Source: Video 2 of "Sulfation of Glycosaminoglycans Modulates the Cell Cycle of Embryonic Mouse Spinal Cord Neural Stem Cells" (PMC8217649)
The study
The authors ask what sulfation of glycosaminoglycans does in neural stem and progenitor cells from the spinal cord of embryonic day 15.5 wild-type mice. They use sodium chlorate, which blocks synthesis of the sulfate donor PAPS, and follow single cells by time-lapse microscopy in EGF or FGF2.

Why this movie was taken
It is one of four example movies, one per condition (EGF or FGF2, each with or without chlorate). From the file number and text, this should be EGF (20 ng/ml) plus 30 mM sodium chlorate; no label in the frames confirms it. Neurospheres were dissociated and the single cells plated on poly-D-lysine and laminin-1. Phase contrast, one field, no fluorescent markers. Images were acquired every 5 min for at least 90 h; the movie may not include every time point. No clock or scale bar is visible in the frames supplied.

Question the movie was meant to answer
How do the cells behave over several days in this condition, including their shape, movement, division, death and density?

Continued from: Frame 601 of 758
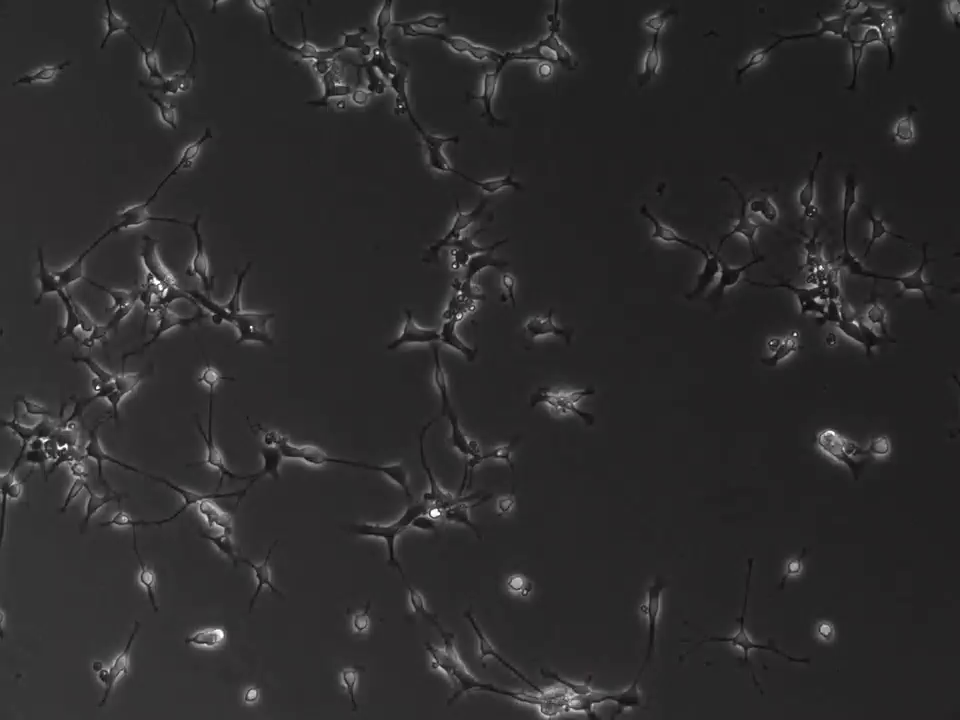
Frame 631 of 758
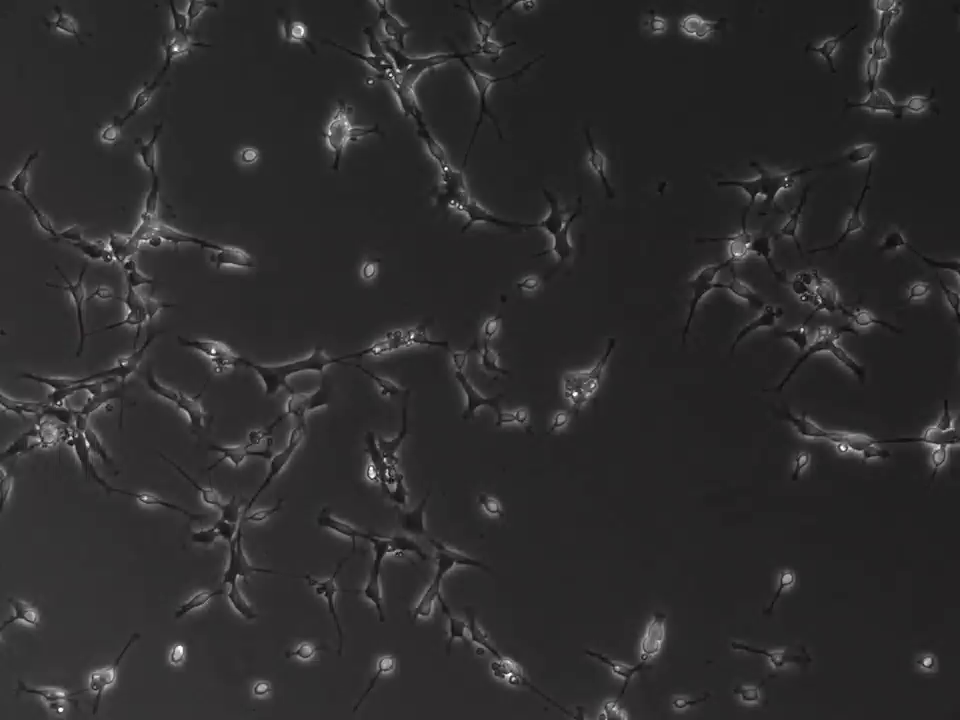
The progenitors are shifting from vertical links to a sideways connection, showing that collective migration can reroute the network within tens of minutes. If every frame was kept, this covers 2.5 h. The central cord parts within the first 50 min as its upper cells swing sideways. Cells from the left then stream out in a thick file and meet the central group, forming one long cord. By the next sampled time the cord has parted from its left source but gained branches to cells below. Traction along the file probably breaks its weakest junction. The top group similarly loses its downward link, then rebuilds a chain to cells it had left.

On the right, a compact granular group opens and stretches into a cord toward the field's edge. The isolated star-shaped cell in the lower right keeps its place for over an hour, then becomes elongated, so a multipolar form need not mean stable differentiation. A cell beside the left meshwork rounds brightly, but I cannot trace daughters. Density has not clearly changed.

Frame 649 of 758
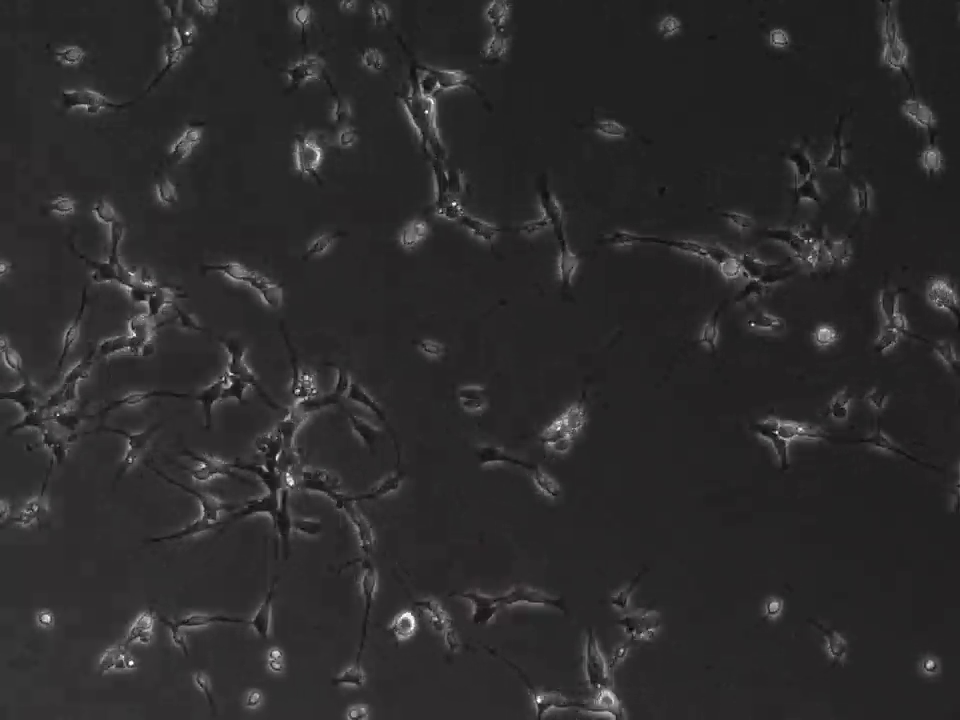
The progenitors are now drawing the lower central groups together, so traction along shared cords gathers cells as well as pulling links apart. If every frame was kept, this covers 90 min. The bottom group shifts left and merges with its neighbour within about an hour. Meanwhile the long cord regains its link to the left meshwork, then parts again and retracts toward the merged cells, leaving a compact hub with radiating arms.

A debris-carrying cell at the cord's end detaches, reaches back with a new process and joins this hub, so its load has not stopped it moving. A side arm of the left meshwork breaks away and stays a separate, elongated unit. The strand below it contracts into bright, rounded bodies, then respreads and reconnects within about 15 min, again showing that rounding alone does not prove mitosis.

On the right, the cells around the granular core regroup and send a long arm inward. Near the bottom, two compact round cells each become a close doublet within about 10 min; the first had pulled in its process beforehand, and its two bodies are mostly still distinguishable 40 min later. These are good division candidates, though neither pair has separated. Density has not clearly changed.

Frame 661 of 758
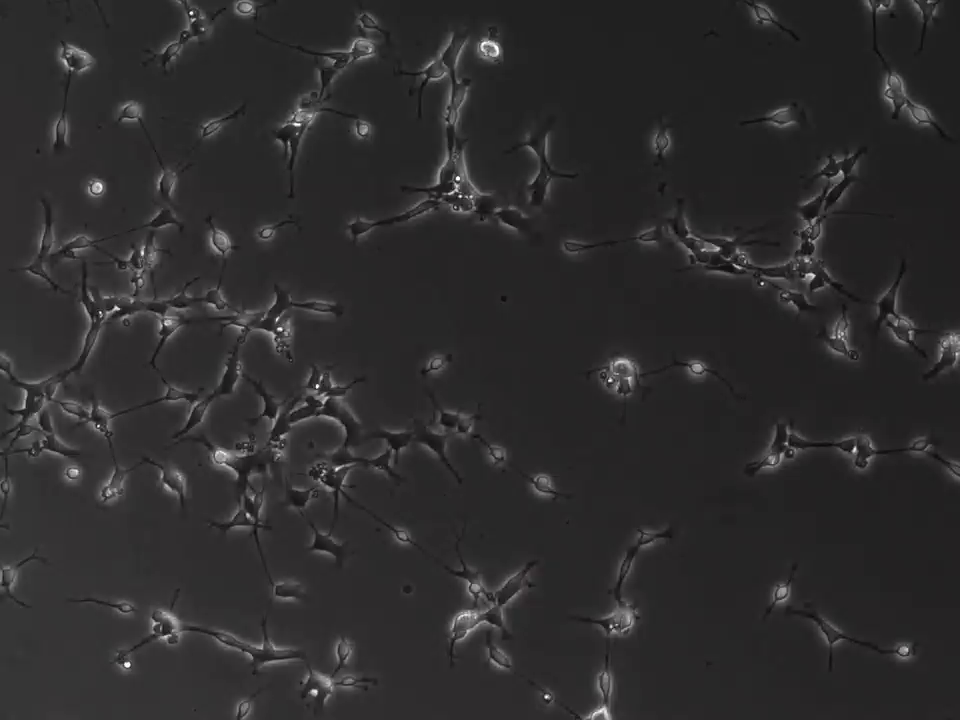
The progenitors are rounding and respreading on a timescale that fits mitosis, and two sites strengthen the case for division. In the right network, one cell stays round for about 40 min, if every frame was kept; beside it a second rounds and, 10 min later, is replaced by two small round bodies while the first is still a single sphere. Angular cells then occupy both sites. The two bodies are therefore probably daughters of the second cell, not of the first. Beside the top cord, one end of a long spindle becomes a bright sphere, turns oval, then gives way to spread cells, all within an hour. The spread cells cannot be assigned to parents with certainty, since neighbours are crowded.

Adhesion recovers elsewhere: a large bright cell at the bottom elongates and joins a chain within about 20 min, and two round cells at lower right end up with processes.

Meanwhile the lower hub opens into an arch and sends cells rightward in a chain, while a long file links it to the bottom cluster. The top cord anchors as a tripod. On the right, an arm reaches the edge group briefly, then parts.

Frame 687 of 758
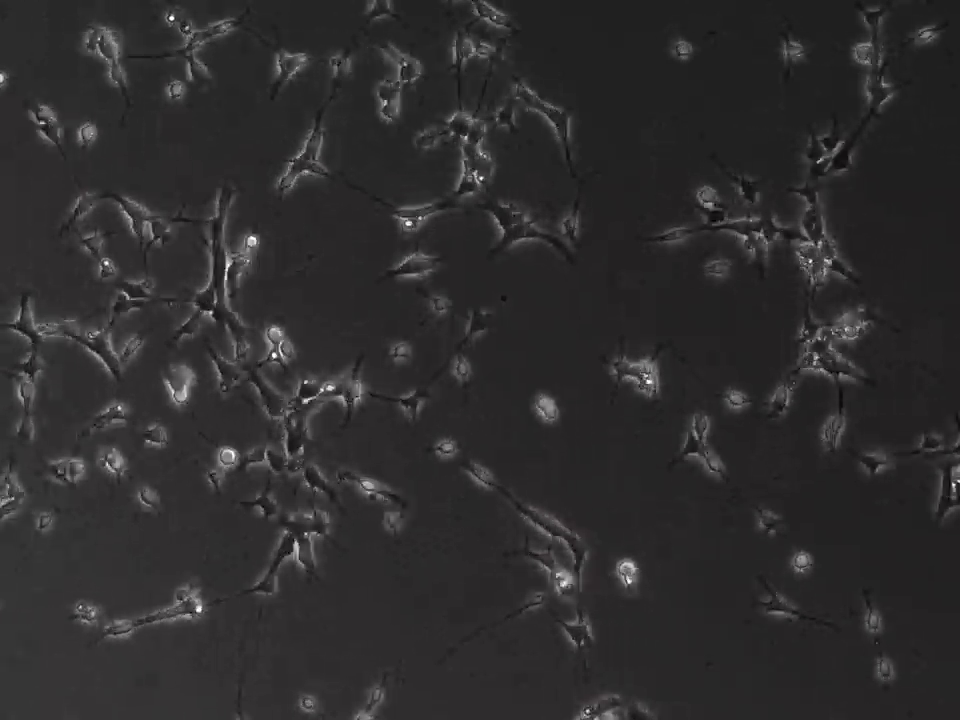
The progenitors are loosening one set of links and regathering along vertical cords, while more cells sit singly between the groups. If every frame was kept, this covers about 130 min. The left meshwork holds its horizontal chain for about 45 min, then its cells crowd into an angular loop and finally line up as one thick cord. The lower hub compacts, fans out and becomes a branching column that nearly reaches the bottom chain. The top tripod stays anchored at first, then loses its side arms and reassembles around a wide loop. On the right, the cells stack into a cord joining the upper chain to the granular cluster. Traction probably realigns cells along whichever contacts survive.

Several cells round up almost together, and some divide. Beside the tripod, a long spindle becomes a sphere, pinches into a doublet within about 20 min and respreads against the tripod group. At the upper edge of the left meshwork, another sphere becomes a doublet over the same period before joining a strand. The daughters are then lost among neighbours. Compact round or short-process cells are more common; detachment from broken chains and arrivals may add to them, but division is part of the increase.

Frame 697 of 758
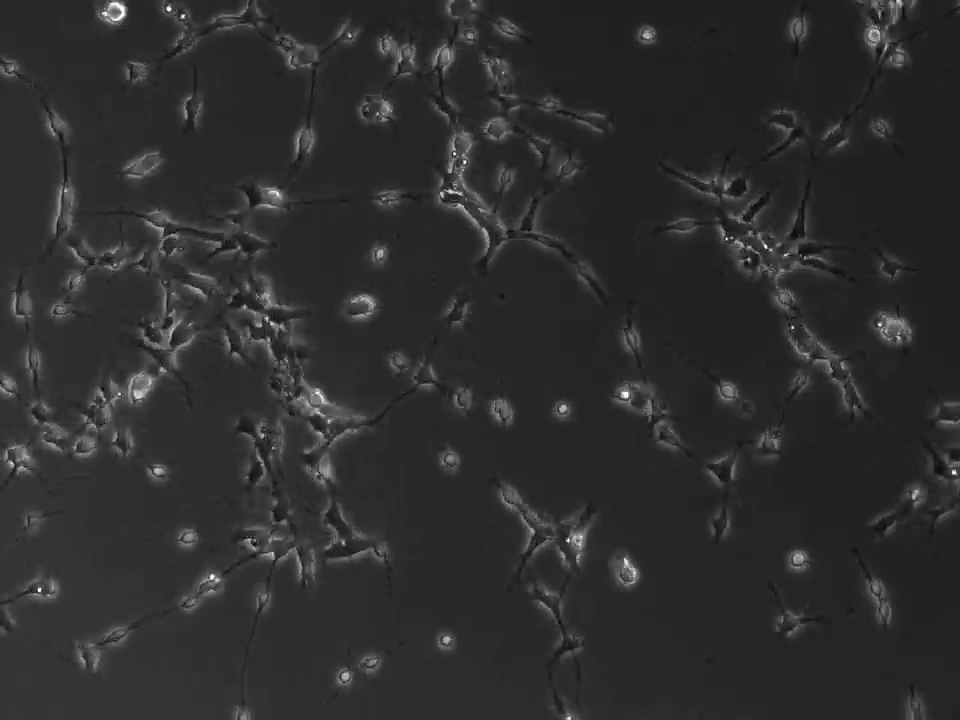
The progenitors are unpacking their thick cords into a broader, better connected meshwork, mostly within about 15 min if every frame was kept. On the left, the cord first joins the column below, then its packed cells spread into many angular bodies with side processes, and the lower end finally splits into two strands around a gap. Cohesion probably slackens there while traction on laminin pulls cells sideways. Slender cells link end to end to bridge the left meshwork to the top group, and others form a long chain at the left edge. On the right, the upright cord loses its upper link and reorganizes into a fan with a diagonal tail.

Near the field centre, what looks like one large bright cell is two cells that had been separate shortly before; within about 20 min they part again, the smaller rounding up as it leaves. This is brief contact rather than division, and it shows how easily a parting pair can pass for daughters. A spindle cell to its upper left rounds up, then becomes oval without visible daughters.

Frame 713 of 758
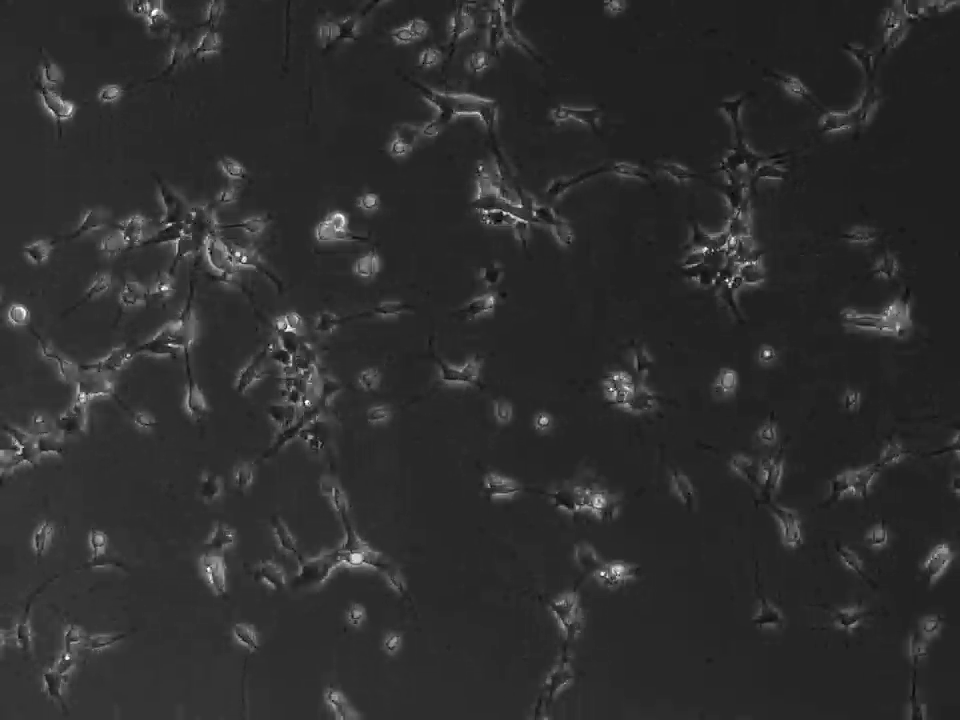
The progenitors are pulling their broad left meshwork apart into compact hubs, so its better connection was transient. If every frame was kept, this covers 80 min. The upper strand draws into an arch within about 15 min, packs tightly, then opens into a star of radiating cells as the thick cord to the lower column thins. The two lower strands come together, and most of their cells end up in a dense, granular column with a narrow tail. Cohesion probably gathers cells while traction on laminin reopens the edges. A small group beside the arch shows both phases: it contracts into a bright mass, respreads into three arms, and reconnects the hub to the lower-left cells.

The bridge to the top group also parts, and its spindle cell, now joined to a neighbour, shortens and becomes bright, probably through recoil rather than mitosis. The top group packs into a knot, then extends a chain to the right cluster, which has lost its tail. Single cells remain common. In the lower right, a lone cell that has stayed round shows two bright bodies side by side, then spreads within about 10 min as a neighbour meets it; this fits division, but the contact prevents me from following two daughters.

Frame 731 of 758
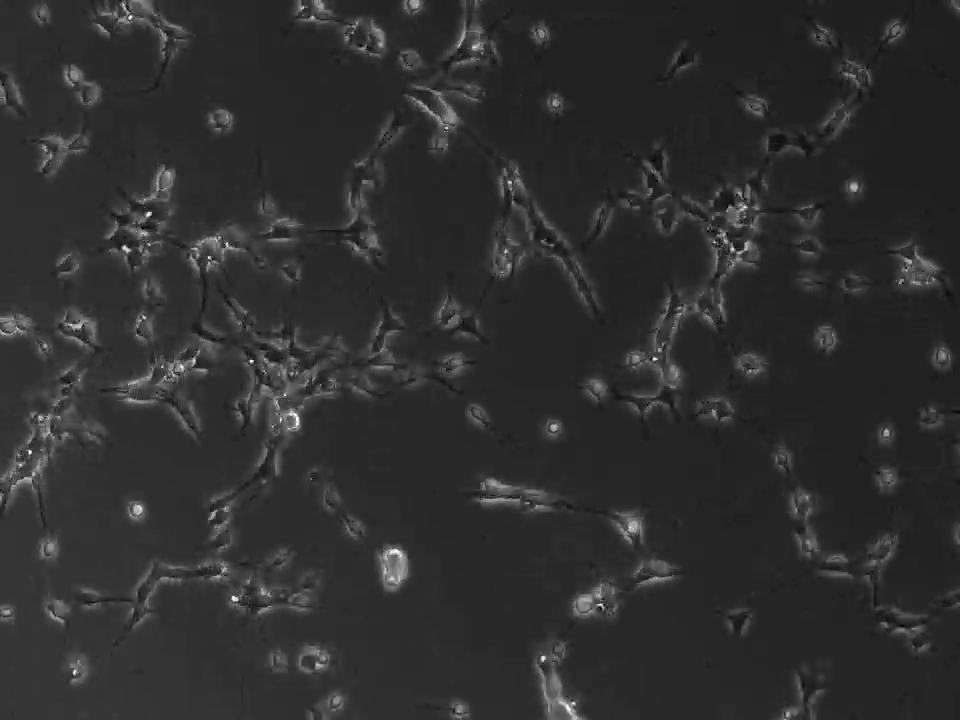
The progenitors are reopening their compact hubs into a wide meshwork, so the packing I described last was another reversible phase. If every frame was kept, this covers 90 min. The dense left column spreads into angular cells within about 45 min while its tail briefly reaches the lower chain. That link then parts, and the column's cells fan sideways toward neighbours, probably as laminin traction overcomes cohesion. Slender cells also rebuild a bridge from the left meshwork to the top group.

On the right, the granular cluster opens into a star, then sends a cord down to the smaller granular group. The top cord stays straight for about an hour before forking.

A bright cell beside the left meshwork rounds fully, then gives way to spread cells, but I see no clear daughter pair. In contrast, the lower tripod's right arm separates and shortens into a bright mass, probably recoil, so brightness alone still cannot identify mitosis.

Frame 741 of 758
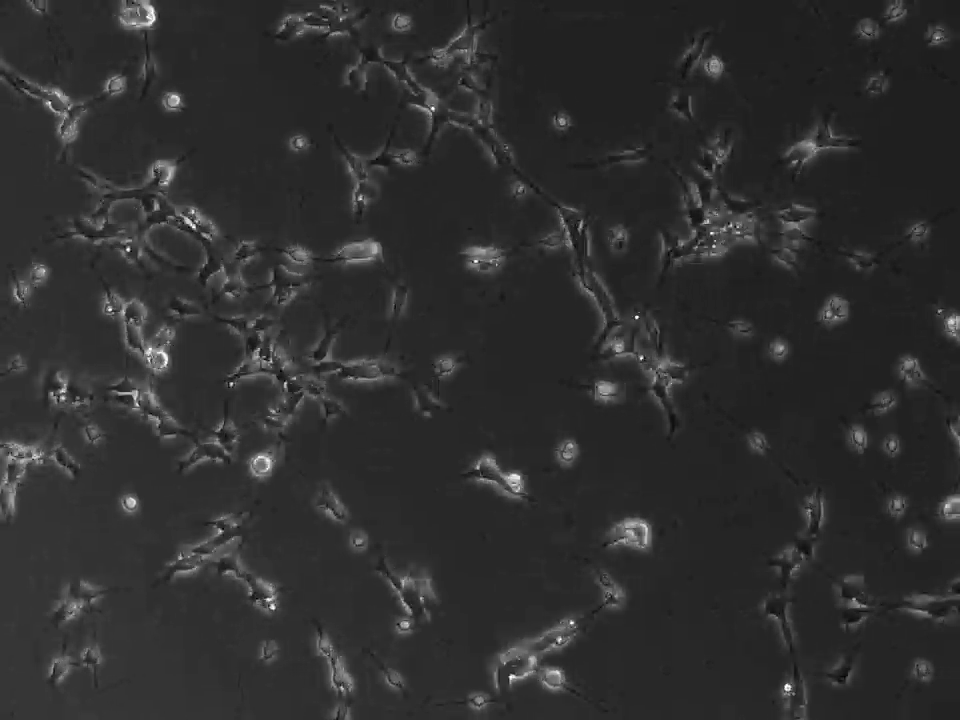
The progenitors are opening packed groups into thin strands around cell-free gaps while exchanging partners, all within about 50 min if every frame was kept. In the upper part of the left meshwork, cells elongate and join into loops, probably because they pull outward without releasing their neighbours. Its bridge to the top group parts within about 10 min, and its lower tail comes away as a separate chain.

On the right, the forked top cord loses one branch, then reaches the smaller group by about 25 min as that group's link to the granular cluster breaks. It stays attached there, so the new anchor forms as the old one fails.

A cell at the upper edge of the left meshwork stays round for at least 15 min, then begins spreading without a clear daughter pair. Another, in the meshwork's lower left, rounds and remains so. A large bright cell below centre stretches and flattens within about 25 min, so recovery of adhesion is clear, but division is not. Density shows no clear change.

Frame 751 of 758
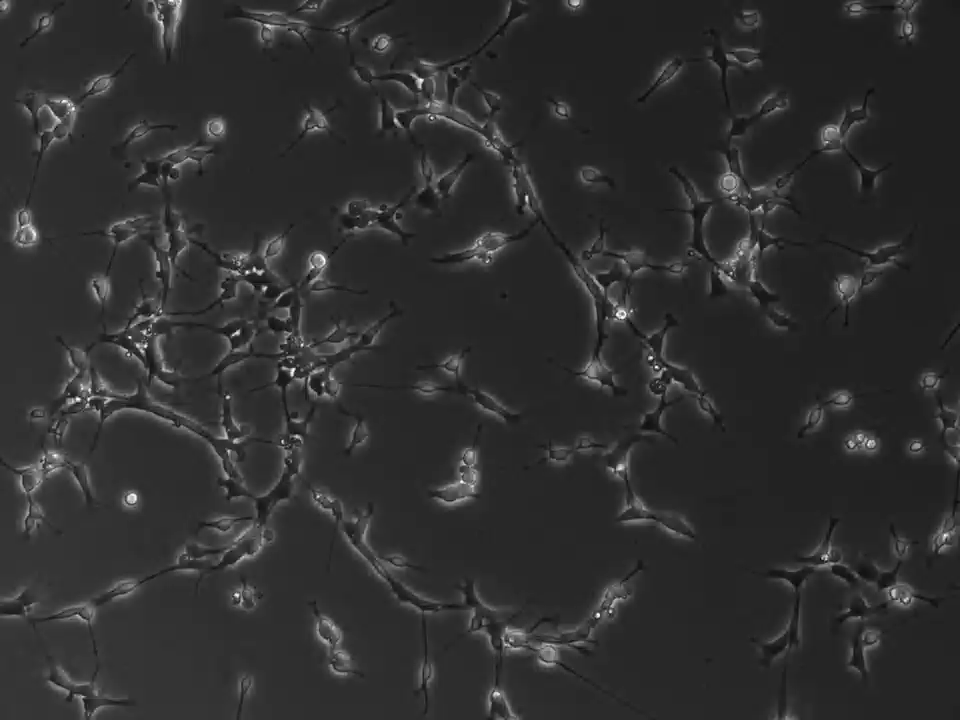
The progenitors are rebuilding the left meshwork on larger loops, within about 50 min if every frame was kept. Its upper ring opens within the first 15 min and stretches into an upright cord, which then joins the lower cells. New cross-links form as a long arch holds the lower edge, and the detached lower chain reconnects. Sustained tension along shared contacts probably smooths and straightens these strands.

The long top cord parts by about 35 min but is continuous again 15 min later, so a lost link can be replaced quickly. The large bright cell below centre flattens and ends up in a branch joined to that cord. On the right, the granular cluster packs together, then opens around a gap.

Near the field centre, a bright doublet separates into two cells with processes. It is not a division: the two were separate round cells about 20 min before the interval began and had only pressed together. The bright meshwork cell that I last noted as staying round loses its round form without a visible daughter pair.

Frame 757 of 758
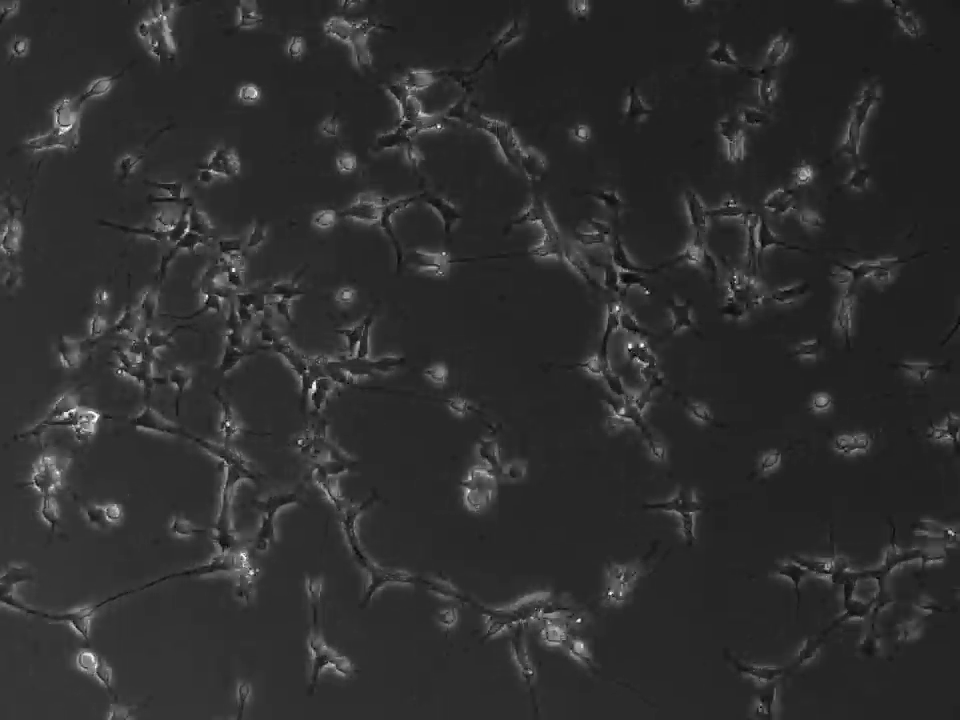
The progenitors are still swapping partners at the end of the movie, within about 30 min if every frame was kept. Left of the long top cord, two closely aligned cells draw apart: one joins the cord, while the other moves away on a taut, thin process and nears the arched group above. This probably reflects traction in opposite directions, since neither rounded first. The cord's lower branch breaks, leaving a separate cross-shaped cell, and the rest gathers around a loop. Below the centre, a slender chain from the left meshwork and a small cell from the right both reach a compact group that had been isolated.

On the right, a smooth round cell at the cluster's upper edge becomes two-lobed after about 20 min, then stretches into two parallel bodies, probably a division caught as the movie ends, and the upper chain parts from the cluster. Across the movie, adhesion, migration and recovery from rounding clearly persist. Cells also divide, and death continues alongside. After its early fall, the number of cell bodies has risen to roughly two and a half times its minimum, with open space left.

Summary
Neural progenitors grip laminin, extend processes and crawl, while cell–cell adhesion pulls them together; the balance between the two probably sets their arrangement. Times assume every 5-min image was kept (about 63 h in all).

At the start, most cells were single, compact and barely spread. By 8 h (frame 97) many were slender and bipolar, and by 16 h (frame 193) they formed chains. The field was sparsest at about 24–27 h (frames 289–321), when countable cell bodies had fallen by over a third; death, detachment, emigration and clustering that hides cells could all contribute. Numbers then recovered. Branched groups joined into a meshwork on the left by 39 h (frame 471), and networks spread across much of the field by 58–63 h (frames 697–757). Links formed and broke within tens of minutes throughout, as groups compacted and reopened.

From the minimum to the end, cell bodies rose roughly two and a half times and covered area about as much, so growth was larger than the changes between neighbouring notes suggest.

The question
The movie answers much of it. Compact cells become bipolar or multipolar, migrate, and build networks that keep remodelling (frames 1, 431, 601, 697, 757). Death is supported by collapsing cells around frames 97–193 and 193–289 and a fragmenting cluster around frames 541–567. Division is visible: cells round up, become a pair, usually within 20–30 min but up to about an hour, and respread as two cells (best around frames 317–335, 397–421, 505–515 and 555–575). A similar course, with daughters visible after 30 min, is reported in these cultures (PMC6078350). Not every close pair is a division: those near the centre around frames 687 and 741 were separate cells that met and parted. Immigration may add to the rise. Rates need full single-cell tracking.

The condition stays inferred. In companion Video 1, probably EGF without chlorate by file order, cells lie flatter with weaker halos and show no comparable early loss. That could reflect chlorate, but it is one field each. In earlier work on the same cell type, FGF2 gave bright, rounded bodies with slender processes and EGF larger, flatter-looking ones (PMC6078350), so a different growth factor is another explanation until the labels are confirmed.

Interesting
1. Groups repeatedly compact and reopen, and broken links are replaced within tens of minutes. Contractility and cadherin adhesion may be competing with laminin traction. I am confident of the behaviour but not the mechanism. Low-dose blebbistatin, N-cadherin blockade or graded laminin, with tracking of link lifetimes, would test it.

2. Motile cells pick up and carry dark remnants, clearing them from busy areas while isolated remnants stay. This could be sticking or engulfment of dying neighbours. I am fairly sure of the transport and unsure of uptake. A pH-sensitive dye on apoptotic cells, with annexin V masking of phosphatidylserine, could separate these.

3. Cell form is reversible: long-rounded cells regained processes or joined groups (around frame 541), and the star-shaped cell of frame 601 later became elongated. Shape may therefore report adhesion, or a passing mitosis, rather than fate or decline. I am moderately sure, since crowding can confuse identities. Sparse labelling, tracking and final staining for nestin, GFAP, O4 and βIII-tubulin would test it.

